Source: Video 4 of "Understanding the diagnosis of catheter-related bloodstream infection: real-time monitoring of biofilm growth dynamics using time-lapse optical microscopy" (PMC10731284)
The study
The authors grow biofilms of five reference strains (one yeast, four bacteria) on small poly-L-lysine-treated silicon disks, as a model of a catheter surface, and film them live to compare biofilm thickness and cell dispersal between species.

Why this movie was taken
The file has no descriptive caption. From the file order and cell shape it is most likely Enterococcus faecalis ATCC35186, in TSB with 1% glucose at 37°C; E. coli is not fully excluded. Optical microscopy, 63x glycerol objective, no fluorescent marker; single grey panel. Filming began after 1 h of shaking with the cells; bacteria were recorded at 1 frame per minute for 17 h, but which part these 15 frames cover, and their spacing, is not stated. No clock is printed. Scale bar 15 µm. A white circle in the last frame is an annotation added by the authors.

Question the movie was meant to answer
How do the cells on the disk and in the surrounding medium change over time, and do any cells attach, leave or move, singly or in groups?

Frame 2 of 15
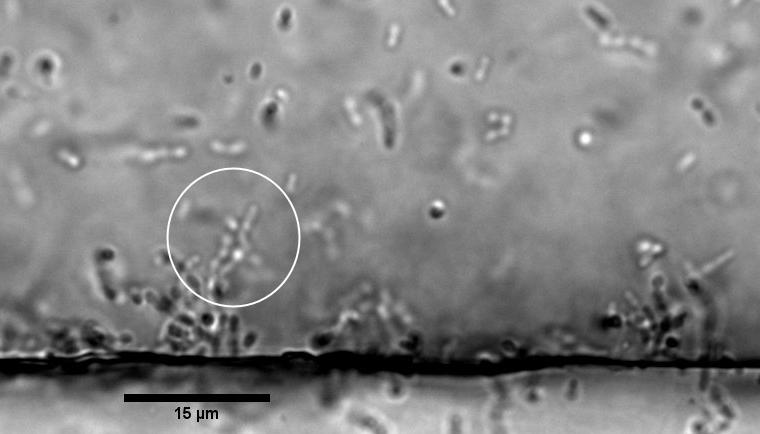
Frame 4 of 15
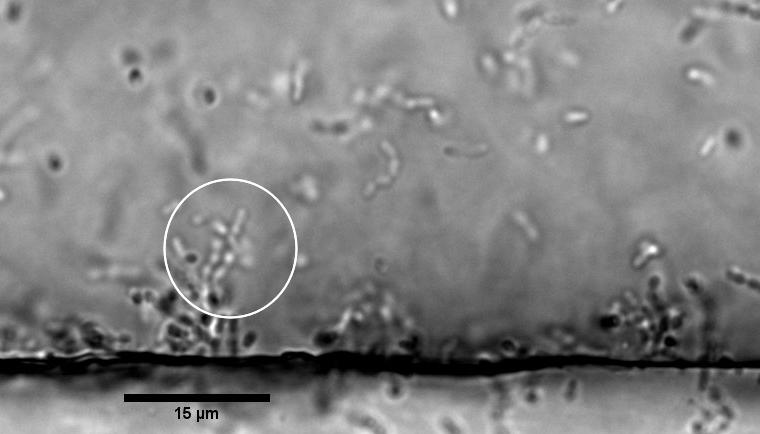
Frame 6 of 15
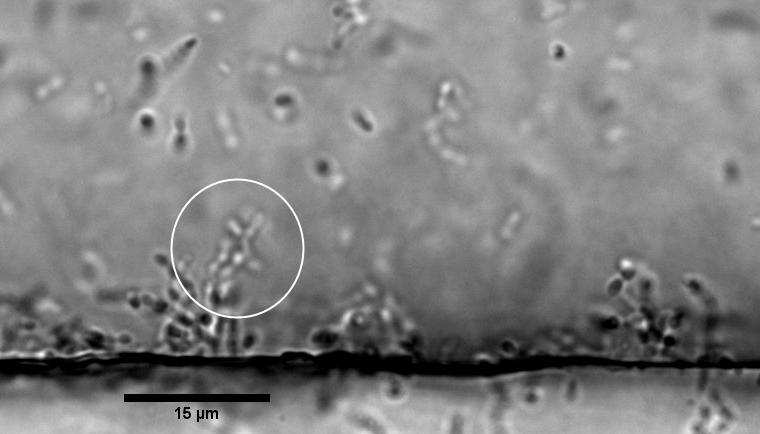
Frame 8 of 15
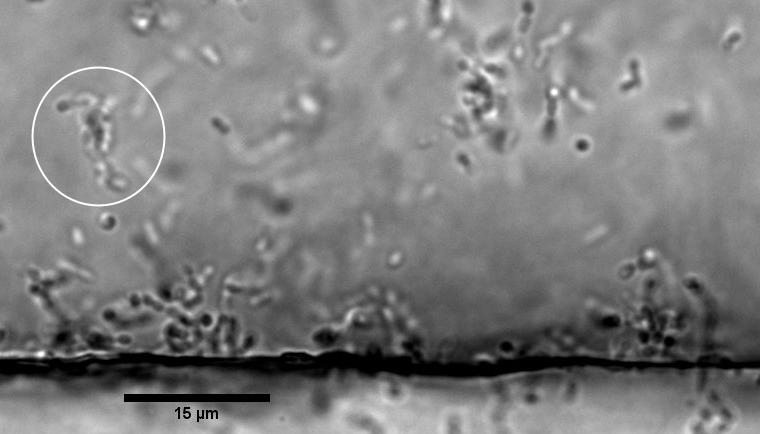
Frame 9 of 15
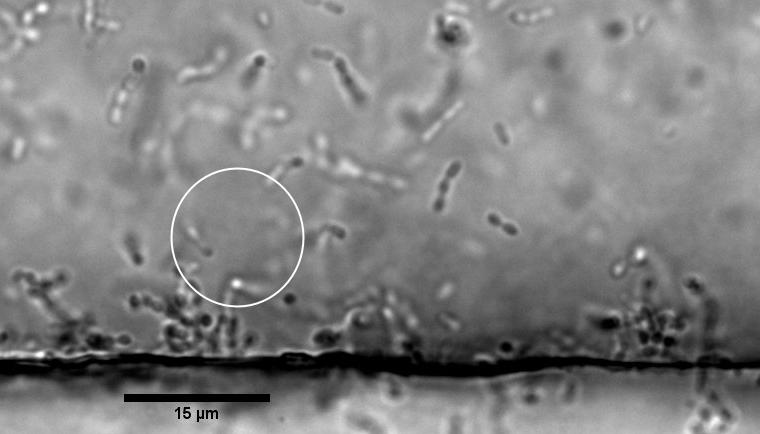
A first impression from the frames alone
Chains branch, which single-axis division alone does not explain. Frames show three- and four-armed junctions: side cells leave the circled array's main strand at acute angles, the frame 5 chain ends in a bright node with several arms and has a side arm, and the frame 13 group is a compact branched cluster. Established knowledge: ovococci such as E. faecalis divide along one axis, so incomplete separation should give unbranched chains. Inference: branching needs something more, such as lateral adhesion between chains (pili, aggregation factors, extracellular DNA), or daughters that partly split and swing out on a hinge while chain growth continues. The notes credit incomplete separation for most of the architecture and do not explain the junctions. They may also be the weak links that decide where groups break. Overlap of chains at different depths is the main caution, but the array's junctions move together over several frames.

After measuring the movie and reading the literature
One bound bacterial cluster; branching mechanism unknown
Of three 'branched' groups of chain-forming bacteria, only one could be followed; its two side-by-side strands and one side cell really move together for six frames, but the film never shows how any such junction formed or broke.

What cannot be tested comes first. No frame shows a junction forming or breaking, there are no depth stacks, and no other film of this species. So the cause of the forks cannot be told, and nothing here says how common they are; an automatic count gave no excess over chance overlap, though that detector failed its control.

Enterococci divide along one axis, so unfinished separation should give plain strings. Three branched groups were named. One of three can be followed. The circled array is present in frames 2-7: a nine-spot pattern from frame 5 refits those frames to 0.09-0.23 um (frame 5 is the template itself), against 0.55-1.54 um after the array has gone and 0.36 um at best in 24 other windows. In a stricter test, the right strand alone predicted the side cell to 0.04, 0.05, 0.07 and 0.21 um in frames 2, 4, 6 and 7, while that cell had moved 0.5-2.6 um. Matching was by hand and frame 3 was left out, but independent crossing chains should not behave like this. The side cell is bound.

The array is not quite stiff. In frame 6 the strands spread from about 1.5 to 1.97 um; in frame 7 the side cell sits farther out, and its angle to the strand ranges from 54 to about 90 degrees. That could be tilt, flexing or a hinge. Nor is it much of a tree: two strands run side by side and meet near the base, with one cell at the side.

The other two groups are single sightings. In frame 5 the lower node has several arms, but the upper arm stops about 1 um from the trunk behind bright halo. The frame-13 group is a few paired cells at mixed focus.

Side-by-side sticking or folding of ordinary chains is my first choice; hinged half-split daughters come second, perhaps for the side cell. E. faecalis clumping by surface adhesins is known, while two related ovococci were reported to split gradually. That junctions are where groups break is untested.

The species is secure: Figure 2B's E. faecalis row shows this field and rings the detached group. The paper reports aggregates and cluster dispersal, without discussing junctions; Figure 1 and Image_1 are schemes. All four other films show different organisms. Searches found no paper following chain junctions in time.

Verdict: one real bound cluster, probably ordinary clumping.

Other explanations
(1) Hinged, partly split daughters: about 25%. For: the side cell stays put at its attachment while its angle varies 54-90 degrees. Against: no division or swing seen; two related ovococci, S. mutans and L. lactis, were reported to split gradually (E. faecalis not in the passages read). (2) Strands pinned to the same base and swayed together by flow, without cross-links: about 7%. The frame 6 widening to 1.97 um favours it a little; the held-out prediction of the side cell argues against it. (3) Overlap at different depths: about 3% for the array; left open, about 50%, for the frame-5 upper arm and the frame-13 group. (4) Turned division plane, true branching: about 5%; no septum resolved. (5) Wrong species: unlikely, Figure 2B's E. faecalis row is this field.

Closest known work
Nearest opened: PMC6256026, E. faecalis aggregation substance makes cells clump, with pili interfering; same kind of cell-to-cell adhesion, but pheromone-induced, and in the passages read not followed at single chain junctions. Left as new: only one array, in one film, whose strands and side cell were measured moving together before loss. Others opened: PMC10731284 (source; pictures the same event); PMC4999543 (hinged separation in staphylococci and Actinobacteria, gradual in S. mutans and L. lactis); PMC5542707 (AtlA septum cleavage sets E. faecalis chain size); PMC7736865 (E. faecalis biofilm aggregation and extracellular DNA, static images); PMC5826255 (S. salivarius auto-aggregation). Passages only for all but the source. PMC10107303, abstract only: pili on the older cell hemisphere.

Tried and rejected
Automatic junction count: fewer junctions than overlaying unrelated frames would give (dark 2.43 per frame against 4.74 expected, or 0.36 against 1.14 at the stricter threshold; bright 3.14 against 4.92, or 1.14 against 1.97). Taken at face value this speaks against branching being common. I do not lean on it, because the detector missed the frame-13 group and fired inside halos, and the frame-5 lower node lay outside its region; but there is therefore no evidence that branching is frequent in this film. A possible second long-lived fork at the left edge (frames 8-15) is a crowded cluster with unresolved connections.

